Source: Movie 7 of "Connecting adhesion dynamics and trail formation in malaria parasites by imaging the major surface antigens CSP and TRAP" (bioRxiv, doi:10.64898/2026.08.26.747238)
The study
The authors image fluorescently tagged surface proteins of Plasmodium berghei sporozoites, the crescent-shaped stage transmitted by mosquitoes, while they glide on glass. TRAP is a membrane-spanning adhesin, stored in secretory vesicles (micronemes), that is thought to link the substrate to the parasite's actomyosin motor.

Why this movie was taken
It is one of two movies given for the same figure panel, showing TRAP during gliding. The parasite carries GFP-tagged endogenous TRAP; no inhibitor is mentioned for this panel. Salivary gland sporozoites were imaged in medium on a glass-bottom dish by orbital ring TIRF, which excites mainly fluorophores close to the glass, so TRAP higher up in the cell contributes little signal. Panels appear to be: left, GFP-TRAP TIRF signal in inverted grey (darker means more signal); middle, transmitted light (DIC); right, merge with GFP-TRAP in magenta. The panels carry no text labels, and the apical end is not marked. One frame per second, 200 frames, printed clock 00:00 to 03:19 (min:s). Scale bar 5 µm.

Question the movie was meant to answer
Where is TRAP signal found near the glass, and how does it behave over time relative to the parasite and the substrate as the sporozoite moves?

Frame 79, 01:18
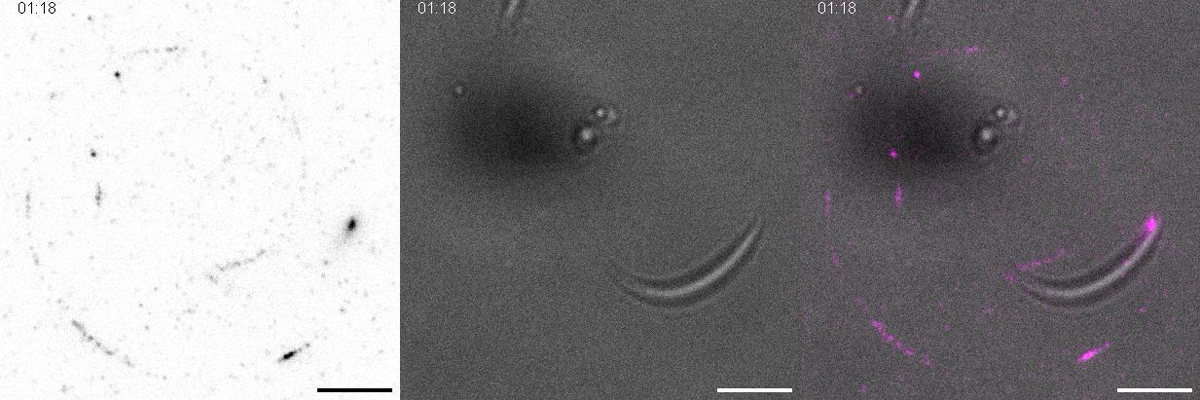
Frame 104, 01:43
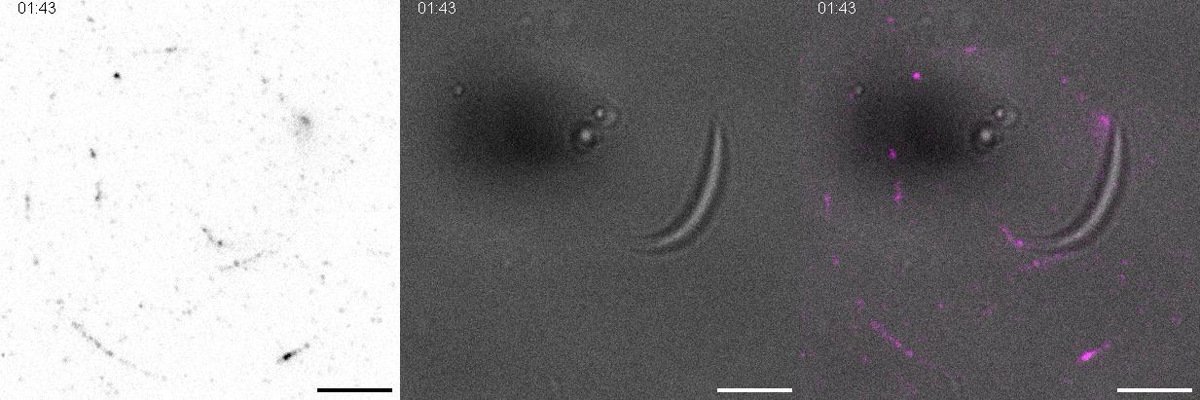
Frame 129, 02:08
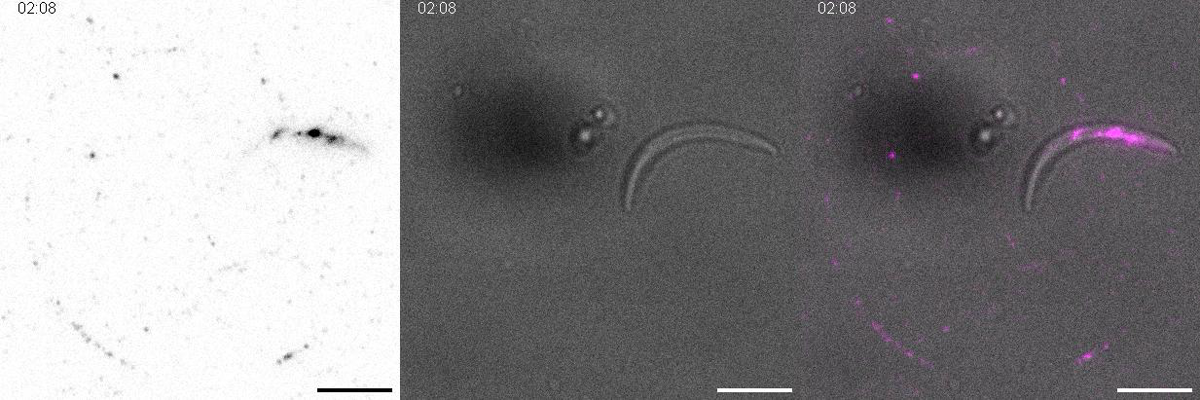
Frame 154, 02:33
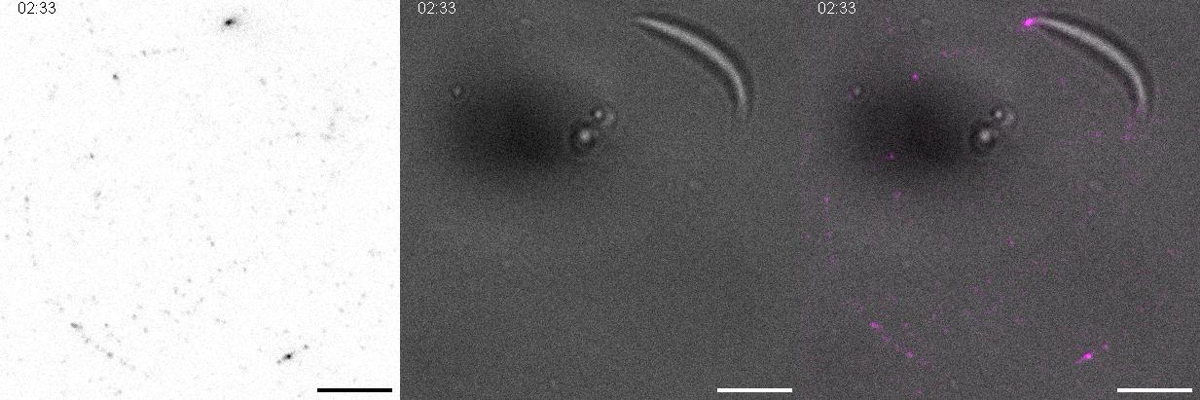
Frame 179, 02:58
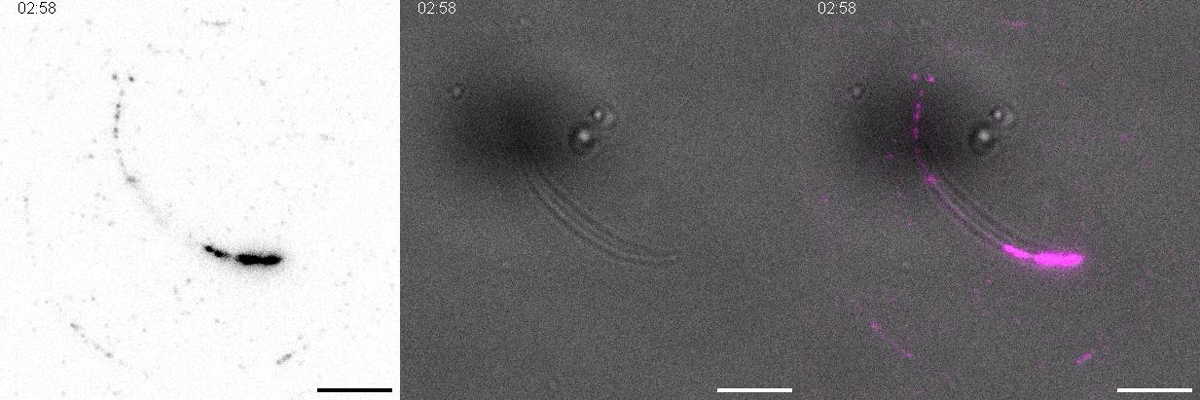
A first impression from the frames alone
New TRAP contacts and deposits recur where older TRAP already lay on the glass. Frames: on the tight circle (01:08) the dense front patch sits at the end of the 00:00 tail streak, and the only faint strip left on that path (01:13-01:19) touches this streak. The tail then pivots in the same region (01:43-02:00) and leaves a punctum visible to about 02:44. At 02:56-02:58 the front patch covers this region again, splits, and leaves the most persistent bead of the final trail, within roughly 0.5 µm of that punctum. At 02:44 the front patch also reaches an older punctum, and the next beaded deposit starts there. Inference: shed TRAP or other trail material may make glass stickier and promote later adhesion (trail memory), or both mark a sticky or raised spot on the glass. The notes treat these deposits separately. A circling cell re-crosses its own path often, so chance is a serious alternative.

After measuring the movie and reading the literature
New adhesion marks rarely land on old ones
A gliding malaria parasite left one bright adhesion mark about a third of a micrometre from an older mark on the glass, but they are separate spots, and in this cell only 8 of 58 new marks lay within half a micrometre of older ones where chance predicts about 10.

The decisive test, comparing glass with and without earlier trail, cannot be run on these movies, so whether shed TRAP makes glass stickier is untested. What can be tested is whether new deposits fall near old ones more often than path-crossing predicts. In this cell they do not: 8 of 58 new beads lie within 0.5 µm of an older one, against 9.7 by chance (p=0.75).

The events themselves are partly real. The tail pivots and leaves a punctum that lasts until the last lap. On that lap the front patch slows nearby and leaves the brightest bead of the final frames. But the slide drifts by about 0.4 µm, as much as the separations being judged. After correction the bead and punctum are 0.35 µm apart and appear as two spots. Both lie 1.7-1.9 µm from the old streak, so this is not one reused site. At the real crossing of the streak the new trail is 18-56, against 76-89 on other stretches and a path median of 15. The strip at 01:13-01:19 coincides with the cell's rear and leaves almost nothing. At 02:44 the old punctum gains no signal and the nearest new bead is 1.16 µm away. The bright lap-1 deposit formed where prior signal was at background.

Not every number agrees. In Movie 6, 6 of 37 new beads are near older ones against 3.6 expected (p=0.087); two adjoin one object. One of nine pooled settings gave p=0.01. The bead by the pivot punctum is locally unlikely, as only 1.6% of that path is so close to a brighter old object. Pooled over both cells, 14 of 95 against 13.3 (p=0.46). The test would detect attraction of 20% of beads (power 0.85-1.00), but not reliably 10% (0.32-0.65). In TLCK-treated Movie 13, 0 of 2 bright new beads are near old ones. Movie 14 appears to repeat Movie 6.

I infer chance proximity, noticed afterwards, on re-crossed glass. Near-Poisson deposition, as the paper reports, fits. A local sticky spot could explain the pivot and bead, but lap B passed 0.43 µm away and left nothing. This applies to two untreated cells only.

Figs 4-6 and S6 do not plot the question, nor does the text I read raise it. The nearest known result is footprint memory in MDCK cells. GFP-TRAP cells crossing unlabelled trails would decide.

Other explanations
(a) Pre-existing sticky or raised spot on the glass (about 9%), applying to this one site only. For: pivot (frames 107-120), slowing and bright bead lie within about 0.4 µm. Against: the lap B centre line passed 0.43 µm from the bead site and left nothing (7-15 before and after); no DIC feature seen there. Untested directly.
(b) Trail memory: shed TRAP or membrane promotes later adhesion (about 6%). For: the bead by the pivot punctum; the Movie 6 hint (6 against 3.6). Against: Movie 7 shows 8 against 9.7; no gain on the 02:44 punctum; nothing left by lap B beside 15 old beads; bright lap-1 deposit on glass without prior signal.
(c) Drift and the width of the saturated patch making neighbours look coincident. Contributes: drift of about 0.4 µm equals the claimed separation, and the patch is about 1 µm wide.
(d) Duplicate frames: rejected, minimum frame difference 3.36.

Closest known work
Nearest: PMC8257581 (opened, passages): MDCK cells leave long-lived footprints, including fibronectin and laminin, that favour adhesion and attract cells to visited areas, shown with conditioned substrates. Same trail-memory idea; different cell and time scale (hours to days).
PMC10431708 (opened, passages): fibroblasts leave integrin-β5-anchored membranous tracks on glass; cancer cells adhere to them through clathrin structures.
PMC3406075 (opened, passages): TRAP cleavage mutants leave fewer circular trails and often appear stuck; no trail re-use passage seen.
PMC12583564 and PMC9111948 (openings only): CSP repeats alter adhesion sites; Cryptosporidium GP900 trails, probably lubricating.
What is left as new: nothing positive. No sporozoite trail-memory report appeared in 7 searches, but the data here do not support the effect.

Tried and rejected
DIC debris for drift: it stays put while fluorescent puncta move, so puncta were used. Patch slowness over older signal: correlations +0.10 to -0.41, none significant in the predicted direction. Nine threshold/radius settings: one nominal p=0.01, not accepted because uncorrected and clustered. A first planted control bypassed detection; replaced by one run through detection. Movie 14 as a replicate: appears to be the Movie 6 recording. A first Movie 6 crop had swapped axes; redone in a check.

